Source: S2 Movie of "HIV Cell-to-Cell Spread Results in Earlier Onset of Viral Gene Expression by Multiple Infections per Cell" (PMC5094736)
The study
The authors use time-lapse microscopy and automated image analysis to measure when HIV gene expression becomes detectable in target cells, comparing cell-free virus with coculture with infected donor cells, and different amounts of virus per cell.

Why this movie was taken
It belongs to the experiments with cell-free virus in MT4, a highly permissive human T cell line, here stably expressing mCherry (red) to mark all target cells. The virus, NL4-3YFP, carries YFP in place of the early gene Nef, so YFP reports early viral gene expression; YFP and mCherry together appear yellow. Virus was washed away after two hours and the protease inhibitor atazanavir added to block further infection cycles. The series used 0.1 to 4 infectious units per cell; the dose in this movie is not stated. Single panel, fluorescence over a greyscale image, 20x objective, one frame every 30 min. Clock shows hours:minutes post-infection, 12:00 to 40:00. Scale bar 20 µm.

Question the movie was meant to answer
Whether and when does YFP signal become detectable in individual cells after exposure to the virus, and how does this timing compare between cells?

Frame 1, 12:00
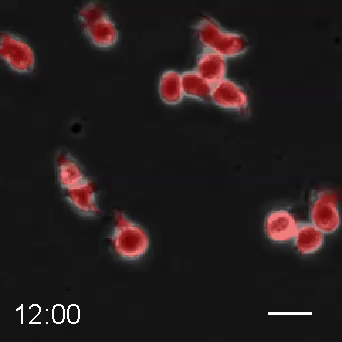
These MT4 T cells are 12 hours past the start of a two-hour exposure to cell-free HIV, and none yet shows detectable early viral gene expression: every cell carries the mCherry target marker, with no visible YFP overlap.

In an infected cell, the viral envelope binds CD4 and a coreceptor (CXCR4 for NL4-3), the core enters, RNA is reverse transcribed, and the DNA integrates into a chromosome. Host factors start transcription from the viral promoter, then Tat amplifies it. Fully spliced early transcripts encode Tat, Rev and Nef; here YFP replaces Nef, so its signal reports that this early programme is running. YFP must also be translated, mature and accumulate above the detection threshold, so its onset lags the first transcription.

Atazanavir leaves these steps intact but keeps newly made virions immature and noninfectious. Later YFP should therefore trace back to the original exposure, either directly or through inheritance by daughter cells. The experiment asks which cells switch on, and how synchronously.

The thirteen or so cells look healthy, some rounded, others elongated or two-lobed with the tapered extensions of motile T cells, and many touch in small clusters. Absence of YFP cannot separate uninfected cells from those still in reverse transcription, integration or sub-threshold expression.

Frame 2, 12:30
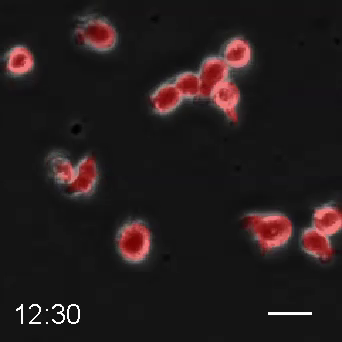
The infected-cell programme, if running in any of these cells, is still below detection at 12.5 hours: every MT4 cell carries mCherry and none shows YFP. The paler rims on rounded cells come from the greyscale overlay and should not be read as early viral expression. Half an hour adds little to the timing question except to push the earliest possible onset later.

The cells are actively remodelling their shape, presumably through actomyosin-driven protrusion and contraction. Within the central cluster, an elongated, two-lobed cell has rounded up while its neighbours shifted but mostly stayed in contact. A lone cell has withdrawn its projection, and a previously round cell near the right-hand group has spread and sent out tapered extensions. These reversible changes suggest ordinary T cell motility rather than a sign of infection.

The count holds at about thirteen, with no clear division or death.

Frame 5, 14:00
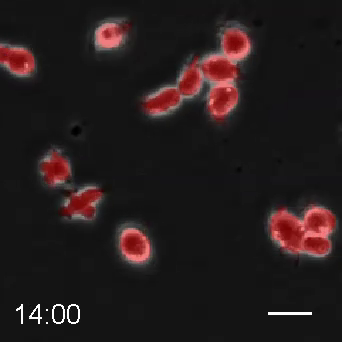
Early HIV expression remains below detection at 14 hours: every MT4 cell still shows mCherry without YFP. If infection has taken hold, these cells may be anywhere from reverse transcription to low-level transcription before Tat feedback has built up enough product. The frames cannot tell these apart, or exclude that a given cell was never infected.

The cells meanwhile keep rearranging their contacts. The pair on the left, touching at 12:30, has pulled apart to at most a thin link, and both cells have gone from compact to spiky, lobed outlines. Such shapes probably reflect actin-driven protrusion; blebbing in a dying cell is possible, but both keep their mCherry, arguing against membrane rupture. On the right, the large spread cell has drawn in its long extensions and met its two neighbours, forming a trio, whereas the central five stay together. Adhesion therefore looks dynamic here. The count is still about thirteen, with no clear division.

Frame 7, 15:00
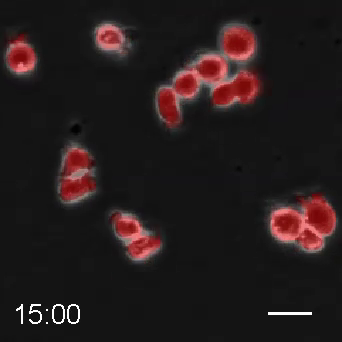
One MT4 cell divides in this interval, the first clear division, while early HIV expression stays undetectable at 15 hours. The lone cell, oval and compact at 14:00, probably already rounded for mitosis, is two smaller touching cells by 14:30. No neighbour has gone missing that could have joined it. Both daughters inherit mCherry and have already begun changing shape, bringing the count to about fourteen. If the mother carried an integrated provirus, replication before mitosis would give each daughter a copy and could make their YFP onsets related; the split would also share out any Tat already made.

The spiky left-hand pair has re-formed contact: one cell rounded up first, then both flattened against each other. This recovery favours reversible protrusion over death. The pale strip between them is greyscale, not YFP.

In the central group, one cell has become two-lobed; given the earlier profiles that rounded up again, this may be simple elongation rather than another division.

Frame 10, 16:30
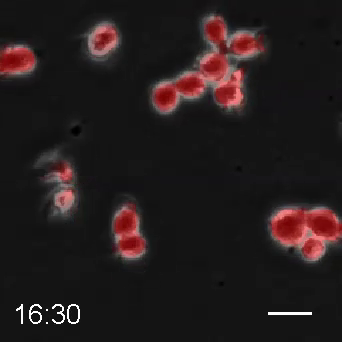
Another MT4 cell probably divides, while early HIV expression stays undetectable at 16.5 hours: all cells keep mCherry and none shows YFP. The large round cell at the edge of the central group, whose size and sphericity fit mitotic rounding, gives way by 15:30 to two smaller tapered cells pointing toward their neighbour. The adjacent two-lobed cell contracts into a single body, which supports elongation rather than division there and makes it a less likely source of the extra cell. The count is now about fifteen.

The left-hand pair changes most. Both cells stretch and stay joined by a thin link, then by 16:30 their mCherry-bearing bodies are compact, with pale, fan-like veils on one side. These may be spread lamellae too thin to hold much mCherry, but early membrane damage with loss of cytoplasm is now a real alternative; recovery of full mCherry would favour the former. The earlier daughters remain in contact, alternately stretching and compacting.

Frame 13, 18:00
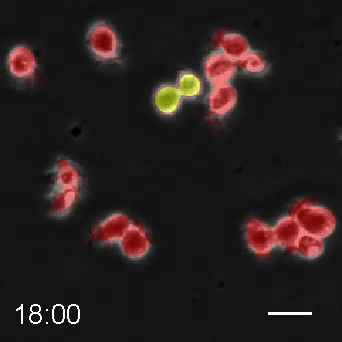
HIV's early gene programme first becomes detectable in this movie in two touching MT4 cells, between 17:00 and 17:30. Both keep their mCherry and remain YFP-positive at 18:00, while the other roughly fourteen cells stay below detection. Tat feedback could drive expression up quickly, but the sudden onset may partly reflect a display threshold, so the time between detection and peak expression cannot be read here.

The shared onset suggests that the two may be sisters of an infected mother that divided before the movie began, inheriting copies of one provirus or its early products. Independent infections, a cytoplasmic link, or signal from one cell being assigned to its touching neighbour remain possible. The right-hand member withdraws its tapered process and rounds up as YFP appears, though uninfected-looking cells do the same.

In the right-hand cluster, a large round YFP-negative cell gives way to two smaller ones by 17:30, probably a division. The left-hand pair regains mCherry-bearing cell bodies with smaller veils, favouring spread lamellae over membrane damage.

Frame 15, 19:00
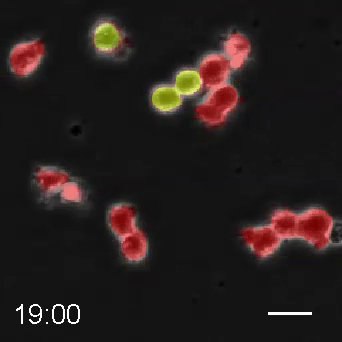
A third MT4 cell switches on detectable early HIV expression between 18:00 and 18:30, about an hour after the first pair. This cell has no touching neighbour, so spillover or a cytoplasmic link cannot easily explain its YFP; its own infection is likely, though an ancestor infected before filming is possible. The lag could reflect differences in entry, reverse transcription, integration or the timing of Tat feedback. All three positive cells persist to 19:00, rounded but intact.

In the right-hand cluster, the small YFP-negative cell probably dies. By 18:30 its place is taken by a granular body without mCherry, as expected if its membrane failed and the cytoplasm leaked out; by 19:00 the body lies at the field edge. Abortive infection, unrelated death or a stray corpse remain possible. Such a loss would remove a target before its infection status could be read.

The 14:30 daughters stay YFP-negative. The left-hand pair's veils return while mCherry persists, again favouring reversible spreading.

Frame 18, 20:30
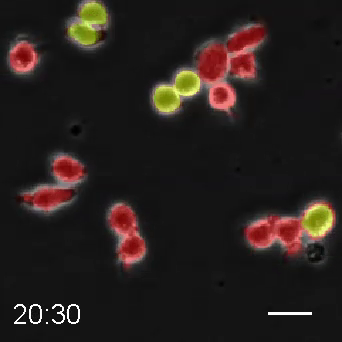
A further MT4 cell, the large one at the outer end of the right-hand cluster, starts detectable early HIV expression between 19:00 and 19:30, about two hours after the first pair. YFP is dim and patchy at first and covers most of the cell by 20:30, a gradual rise that fits accumulating reporter, probably boosted by Tat feedback. Its touching neighbours stay negative, as does the large central cell beside the first YFP-positive pair, so contact alone has not spread the signal.

The lone positive cell widens at 19:30, and two YFP-positive cells occupy its place by 20:00. This is probably division with reporter inheritance, not another onset, though a positive cell entering from the nearby field edge is possible. Vpr is known to arrest infected cells in G2; if this is division, that block was not yet effective here.

The left-hand pair recovers compact, mCherry-filled bodies without veils, supporting reversible spreading. The granular corpse remains mCherry-free.

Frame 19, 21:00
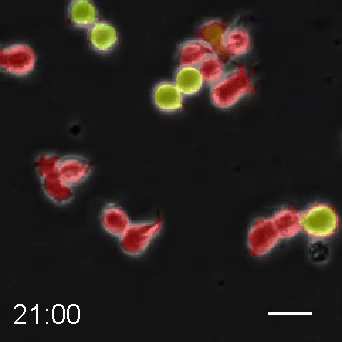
Another MT4 cell in the central group crosses the detection threshold for early HIV expression between 20:30 and 21:00, about three and a half hours after the first pair. Its YFP is dim against its mCherry, as expected if reporter has only begun to accumulate. It is probably the formerly elongated outer cell, but the group rearranged too much to be sure. It does not touch the first positive pair, and closer neighbours remain negative, favouring its own infection over spillover.

The large YFP-negative cell beside that pair probably divides: two smaller mCherry-positive cells now occupy its place, and the group gains one cell. Its earlier enlargement fits a cell preparing for mitosis.

The right-hand positive cell now carries YFP throughout, consistent with continued accumulation. The upper positive pair rounds into two distinct, similarly sized cells, which fits the suspected division. In the left-hand pair, one cell seems to bend around its partner, though its two lobes could be an early split.

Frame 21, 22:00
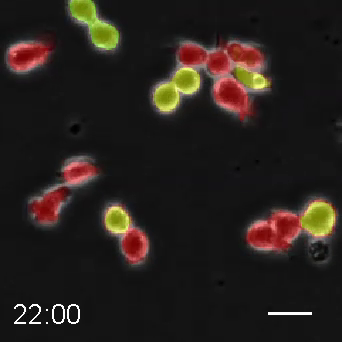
One of the two daughters from the 14:30 division now switches on early HIV expression, between 21:00 and 21:30, about four hours after the first pair. Its touching sister stays negative through 22:00. Virus was washed off long before that division, so infection probably dates from the mother. In other MT4 infections, half of incoming viruses had integrated only by about 19 hours (PMC4472667), so an unintegrated genome could have passed to one daughter only; alternatively both carry the provirus but differ in chance Tat activation. The sister could still follow.

The central group's YFP at 21:00 was well above background, yet is not seen at 21:30, when the outer cells are tangled and thinly spread. Because the reporter should not vanish and return within an hour, the positive cell was probably hidden or spread too thin. By 22:00 an elongated outer cell is strongly YFP-positive, probably the same cell after rearrangement, while the adjacent two-lobed body has faint YFP patches, which could be a starting infection or overlap.

The upper positive pair shows less mCherry relative to YFP, consistent with reporter accumulation, and is joined by a narrow neck. The left-hand pair remains two cells, favouring bending over a split.

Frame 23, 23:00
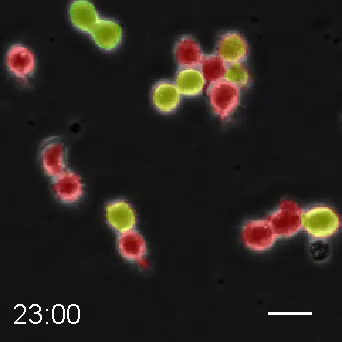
A second outer MT4 cell in the central group now clearly runs HIV's early gene programme, about five to six hours after the first pair. The two-lobed body with faint YFP patches at 22:00 and its YFP-positive neighbour overlap at 22:30, then resolve by 23:00 into two YFP-positive cells. This favours a starting infection over simple overlap, and a single lobed cell over two. The overlap blurs which cell is which, however, and both have uneven YFP, so their intensities cannot be ranked. As touching cells, they could be related by descent or infected separately.

The sister of the cell that switched on by 21:30 remains negative, about an hour and a half later. She extends and repositions a process while her positive sister stays compact. Most YFP-positive cells are rounder than the shape-changing negative left-hand pair, perhaps because infection alters the cytoskeleton or cell cycle, though the elongated positive cell at 22:00 shows that expression does not abolish protrusion. The upper positive pair stays joined, with a broader contact but two distinct bodies.

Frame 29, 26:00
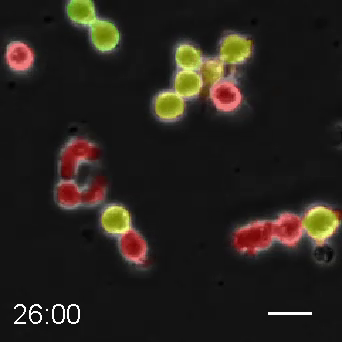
HIV's early gene programme switches on in two more central MT4 cells between 23:00 and 23:30, about six hours after the first pair. Both are dim at 23:30 and brighten in each following frame; the cell next to the first pair fills with reporter by 25:00, while the middle one stays dimmer and uneven. They are probably the daughters of the division seen by 21:00, which would explain a shared onset, although signal from touching positive neighbours could contribute to the middle cell.

The smaller outer positive cell there becomes compact at 24:30, pales at 25:30 and leaves only faint, irregular traces by 26:00. It may be dying, as HIV-expressing cells can, but these cells also spread into thin veils and recover, or it could have slipped beneath its neighbours; its loss cannot yet be called.

The positive daughter of the 14:30 division extends and withdraws a process, so expression still permits protrusion. Her sister stays negative at least four and a half hours after her onset, so inheritance or activation has been unequal so far. The left-hand pair keeps remodelling, YFP-negative.

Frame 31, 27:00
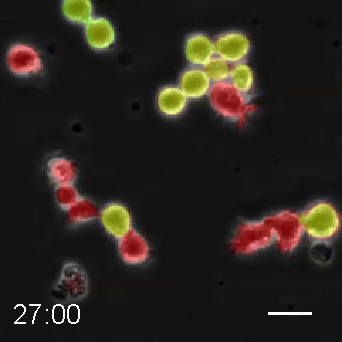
No clearly new infected lineage switches on in this hour, although the central group gains a YFP-positive cell. This small cell appears beside the negative one by 27:00, already well filled with reporter, unlike the dim onsets seen earlier. It is probably the small outer cell filling out again or re-emerging from beneath its neighbours, so it was not lost; a daughter of the middle cell, which was larger at 26:30 and is smaller now, is less likely. The middle cell's YFP has become more even, supporting its own expression over spillover.

Its mCherry-only neighbour extends a branching process and stays negative despite the contact. The 14:30 sister is also still negative, about five and a half hours after her sibling's onset.

The left-hand pair now forms three bodies, either a division or a lobed cell. A granular corpse with traces of mCherry appears below them; no resident cell is clearly missing, so it probably drifted in.

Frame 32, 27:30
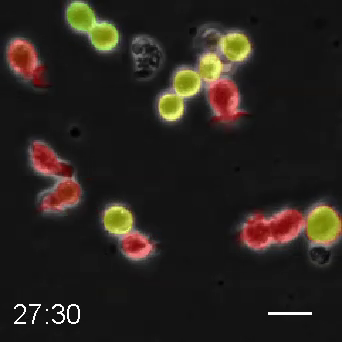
HIV's early gene programme becomes detectable in two more MT4 cells between 27:00 and 27:30, about ten hours after the first pair: the lone cell near the upper pair and the rounded lobe of the lower left-hand cell. Both were at background at 27:00 and are now dim but clearly YFP-positive against their mCherry. Neither newly positive lobe adjoins a bright cell in the previous frame, so spillover is unlikely; slow reverse transcription, integration or late Tat feedback could each explain the delay.

Two of the central group's six positive cells nearly lose both mCherry and YFP. A pale, granular outline stands in place of one at the outer edge, and a faint remnant lies beside the middle cell. Membrane rupture would look like this, but so would a cell spread too thin to show its cytoplasm, as happened in the left-hand pair earlier, so death cannot be called from one frame. A separate granular corpse nearby is probably the drifting one that has left the lower field.

The three left-hand bodies now look like two lobed cells, weakening the case for division. The 14:30 sister stays negative six hours after her sibling's onset.

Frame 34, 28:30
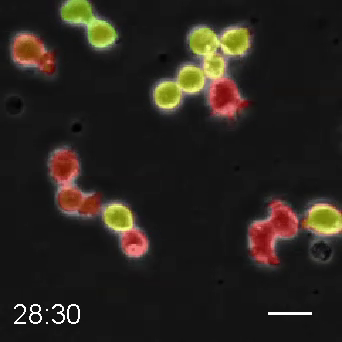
HIV's early gene programme strengthens in the two late-starting MT4 cells and switches on in a third. Reporter roughly doubles in the lone cell near the upper pair within an hour, and in the lower left-hand cell it spreads from the rounded lobe to both lobes, which fits one cell with shared cytoplasm. The upper left-hand cell, at background at 28:00, is dimly YFP-positive throughout by 28:30. These onsets come about ten to eleven hours after the first pair. With virus washed away and later cycles blocked, the delay probably lies in reverse transcription, integration or slow Tat feedback.

In the central group, a full YFP-positive cell occupies the place of the pale outline by 28:00, so that cell had probably spread thin transiently rather than died. The middle positive body also flattens at 28:00, then rounds up. Overlap makes it unclear whether a sixth positive cell is hidden here or gone. The drifting granular corpse has left.

The lower left-hand cell swings its process toward the positive 14:30 daughter, whose sister remains negative seven hours after her onset.

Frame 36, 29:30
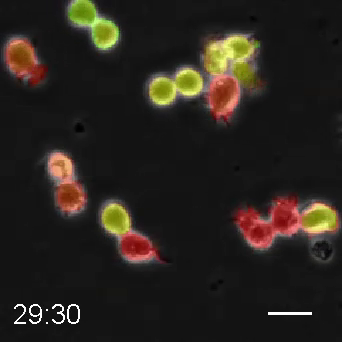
HIV's early gene programme becomes detectable in the last negative central MT4 cell between 28:30 and 29:00, about eleven and a half hours after the first pair. Its YFP is dim but present through the cell body at 29:00 and nearly doubles by 29:30, leaving only the thin processes looking mCherry-only. It touched bright positive neighbours for hours without this signal, so spillover is unlikely; slow integration or late Tat activation of its own provirus is more plausible. YFP in the upper left-hand cell more than doubles over the hour, as expected if its recent onset was genuine.

The lower left-hand cell draws its two lobes into one round body, supporting a single cell. In the central group, a pale, veiled area at 29:00 is occupied by a dim YFP-positive body by 29:30, which probably reflects transient thinning and recovery, although overlap obscures identities.

The 14:30 sister stays negative eight hours after her sibling's onset, as do the two remodelling right-hand cells, which round up and then spread again.

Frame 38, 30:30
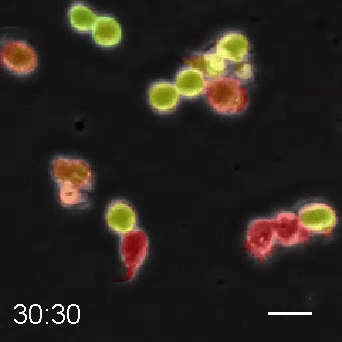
Virus-induced death now looks likely in one HIV-expressing central cell, while no further MT4 cell switches on. The outer YFP-positive cell draws into a small round body with a trailing wisp by 30:00, then by 30:30 is a smaller, granular cluster with pale, lobed contents and much weaker YFP and mCherry. This stepwise shrinkage and fragmentation resembles apoptosis; because central cells have thinned and recovered before, the next frames must confirm it.

The patchy body beside it resolves into a compact bright part and a dimmer tapered part, either two overlapping cells or one uneven cell. If two, all six earlier positive cells were still present at 30:00.

The late starters keep their YFP, which strengthens in the upper left-hand cell by 30:00, consistent with reporter accumulation. That cell then spreads while its partner compacts beside a pale veil, so expression still permits remodelling. The 14:30 sister rounds up, then extends a process in a new direction, still negative nine hours after her sibling's onset.

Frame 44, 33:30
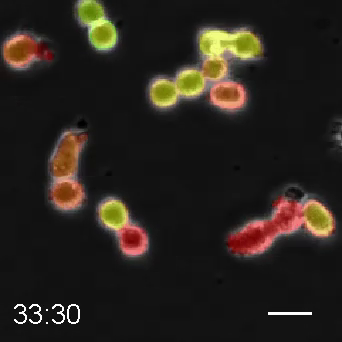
HIV's early programme is now running in all but three MT4 cells, and no new cell switches on over these three hours. The late starters keep mCherry-dominated signal for hours after onset, whereas the right-hand positive cell filled with YFP within about 90 minutes. They probably express more slowly or weakly, perhaps because of integration site, provirus number or weaker Tat feedback. The last central starter barely brightens after its first hour or so, which recalls the plateau of a Nef-position reporter a few hours after onset in other MT4 infections (PMC4472667).

The dying-looking central cell has faded further at 31:00 and is a pale veil almost without YFP or mCherry by 31:30. It does not refill through 33:30, when five positive cells remain beside the last central starter, so one death is now likely. It differs from one cell of the upper pair, which turns pale and granular at 33:00 but refills by 33:30, and from the upper left-hand cell, which recovers similarly: expressing cells can still spread reversibly.

The 14:30 sister rounds up, still negative twelve hours after her sibling's onset. Both right-hand negatives remodel beside a fluorescence-free corpse, probably the one that has stayed near this cluster.

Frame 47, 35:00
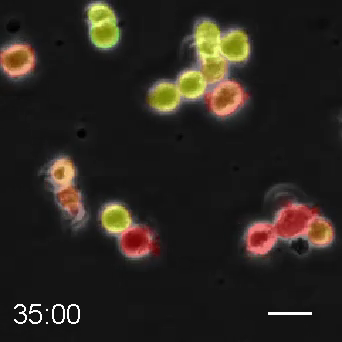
No further MT4 cell switches on HIV's early programme by 35:00, so the 14:30 sister and the two right-hand cells remain the only negatives. The sister, now thirteen and a half hours behind her sibling's onset, extends and repositions a process. She may lack a provirus, carry a silent one or simply be late; her negative state alone cannot separate these.

The left-hand pair shows how fast these cells remodel: both bodies compact within pale veils at 34:00, fill out at 34:30, then compact again at 35:00, keeping mCherry and YFP throughout. This argues against membrane rupture. A similar veil fans from a right-hand negative cell, so this spreading does not require detectable viral expression.

That cell's YFP-positive neighbour becomes smaller and less YFP-dominated by 35:00. Partial overlap or early shrinkage could explain this, and one frame cannot decide. The central group keeps its six positive cells, though one has become two-lobed, and the lone late starter withdraws its beaded process while its signal stays mCherry-dominated.

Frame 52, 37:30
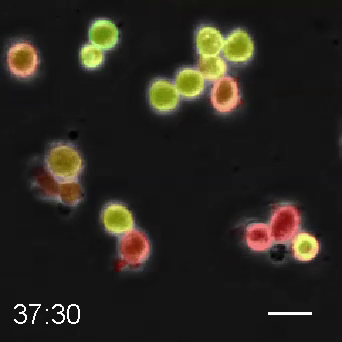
HIV's early programme starts in the 14:30 sister between 36:00 and 36:30, about fifteen hours after her sibling. Her YFP is dim but fills the whole body and rises in each frame to 37:30, while the two right-hand cells, one of which also touches a bright cell, stay at background, so spillover is unlikely. Late Tat activation of a shared provirus or a later integration are both plausible.

The upper left-hand late starter keeps gaining YFP, though mCherry still matches or exceeds it, so at least this cell accumulates reporter slowly rather than staying weak. Its partner spreads into a dim flap beside a compact lobe, more probably remodelling than division.

The outer cell of the upper positive pair rounds and shrinks by 35:30 and stays small to 37:30, at about two thirds of its former area, with fluorescence retained. Its lasting condensation could be an early sign of virus-induced death, but its membrane is evidently intact. The right-hand positive cell swells back by 35:30, making its small size at 35:00 transient, then compacts to about two thirds by 37:00 without leakage. A central positive cell extends and withdraws a process by 36:30, and all six positives there persist, the two-lobed one now rounded.

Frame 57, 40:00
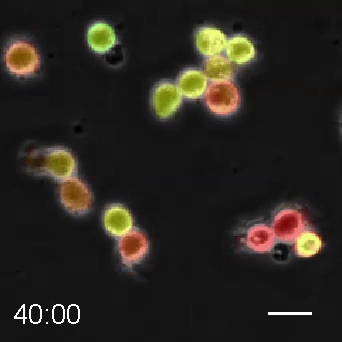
HIV-expressing MT4 cells now show their clearest death. The already shrunken upper cell loses fluorescence by 38:00, becomes a pale granular ghost at 38:30, and is a dark, fluorescence-free corpse from 39:00 onward. Unlike earlier thinned cells, it never refills, so its membrane has probably failed and leaked both YFP and mCherry; soluble mCherry is used elsewhere as a marker of intact T cells for this reason (PMC5896883). Condensation before leakage fits apoptosis with secondary necrosis. Viral toxicity is likely, about twenty hours after this lineage's onset, yet its probable sister survives beside the corpse. The right-hand positive cell remains compact but intact.

The 14:30 sister's YFP keeps rising, confirming her onset. Her delay of about fifteen hours could reflect late Tat activation, though late integration remains possible.

The last central starter stretches into two bodies joined by strands at 38:30, then becomes one round cell by 40:00, showing elongation rather than division. The lower left-hand cell's flap also retracts.

Only the two right-hand cells remain negative; they are probably sisters from the 17:30 division, so both could descend from one uninfected mother. Detectable onsets thus span about nineteen hours after one shared exposure, although related cells are not independent infections.

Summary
HIV enters MT4 cells, reverse transcribes its RNA and integrates; Tat feedback then amplifies transcription, with YFP in Nef's place reporting the early programme. No cell showed YFP from 12:00 until two touching central cells switched on between 17:00 and 17:30. A lone upper cell followed by 18:30, the outermost right-hand cell by 19:30, outer central cells from 21:00 to 23:00, one daughter of the 14:30 division by 21:30 and two more central cells by 23:30. The lone left cell, left-hand pair and last central cell followed at 27:30–29:00. The daughter's sister became dimly positive by 36:30 and kept brightening. Washout and atazanavir make fresh rounds of infection an unlikely explanation for late onsets. Cells meanwhile changed shape, re-formed contacts and, early on, divided, so daughters could inherit proviruses. Several cells thinned and refilled, but one upper positive cell shrank from about 35:30 and clearly died at 38:30–39:00; a central cell was probably lost near 31:00. At 40:00, about 13 of 15 living cells were positive.

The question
This movie answers partly. It clearly shows YFP becoming detectable in most individual cells, and asynchronously: none at 12:00, two at 18:00, all but three by 29:00, and all but two by 36:30. Detectable onsets run from about 17 to 36.5 hours after exposure began; all but one fall between 17 and 29 hours. Other MT4 infections show comparable asynchrony, with half of cells positive for a Nef-position reporter at about 30 hours (PMC4472667). Touching or related cells sometimes start together, while the 14:30 daughters differ by about 15 hours. Timing is limited by 30-minute sampling, display threshold and uncertain identities in the central group. Divisions, some perhaps before filming, make these cells non-independent. Dose effects and the responsible step cannot be judged here.

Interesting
1. The 14:30 daughters began expression about 15 hours apart, whereas the probable daughters of the 21:00 central division started together, and the probable sisters of the 17:30 right-hand division both stayed negative. Unequal provirus inheritance, separate integrations or chance Tat activation could explain the first pair. Integration in MT4 cells elsewhere has a half-time near 19 hours (PMC4472667), so it may have followed that division. Descent and both onsets of the 14:30 pair are well supported. Lineage tracking with integration-site sequencing, or adding an integrase inhibitor after division, would separate late integration from late activation.

2. Isolated early starters reached the display's YFP maximum within about 30 to 90 minutes, whereas every cell starting after 27:00 was still below it at 40:00, although the upper left-hand cell kept gaining. Weaker integration sites, fewer proviruses or slower Tat feedback are possible. I am fairly sure of the contrast, but not the cause, because display saturation hides true intensity. Raw YFP traces across doses, with added Tat, would test it.

3. Divisions cluster before about 21:00, with none clearly supported later, even in the two negative right-hand cells. Viral cell-cycle arrest by Vpr or Vif might explain positive cells, but silent infection, phototoxicity or culture stress could affect all. Confidence is low with so few cells. Uninfected controls, a cell-cycle reporter and vpr/vif mutants would distinguish these.

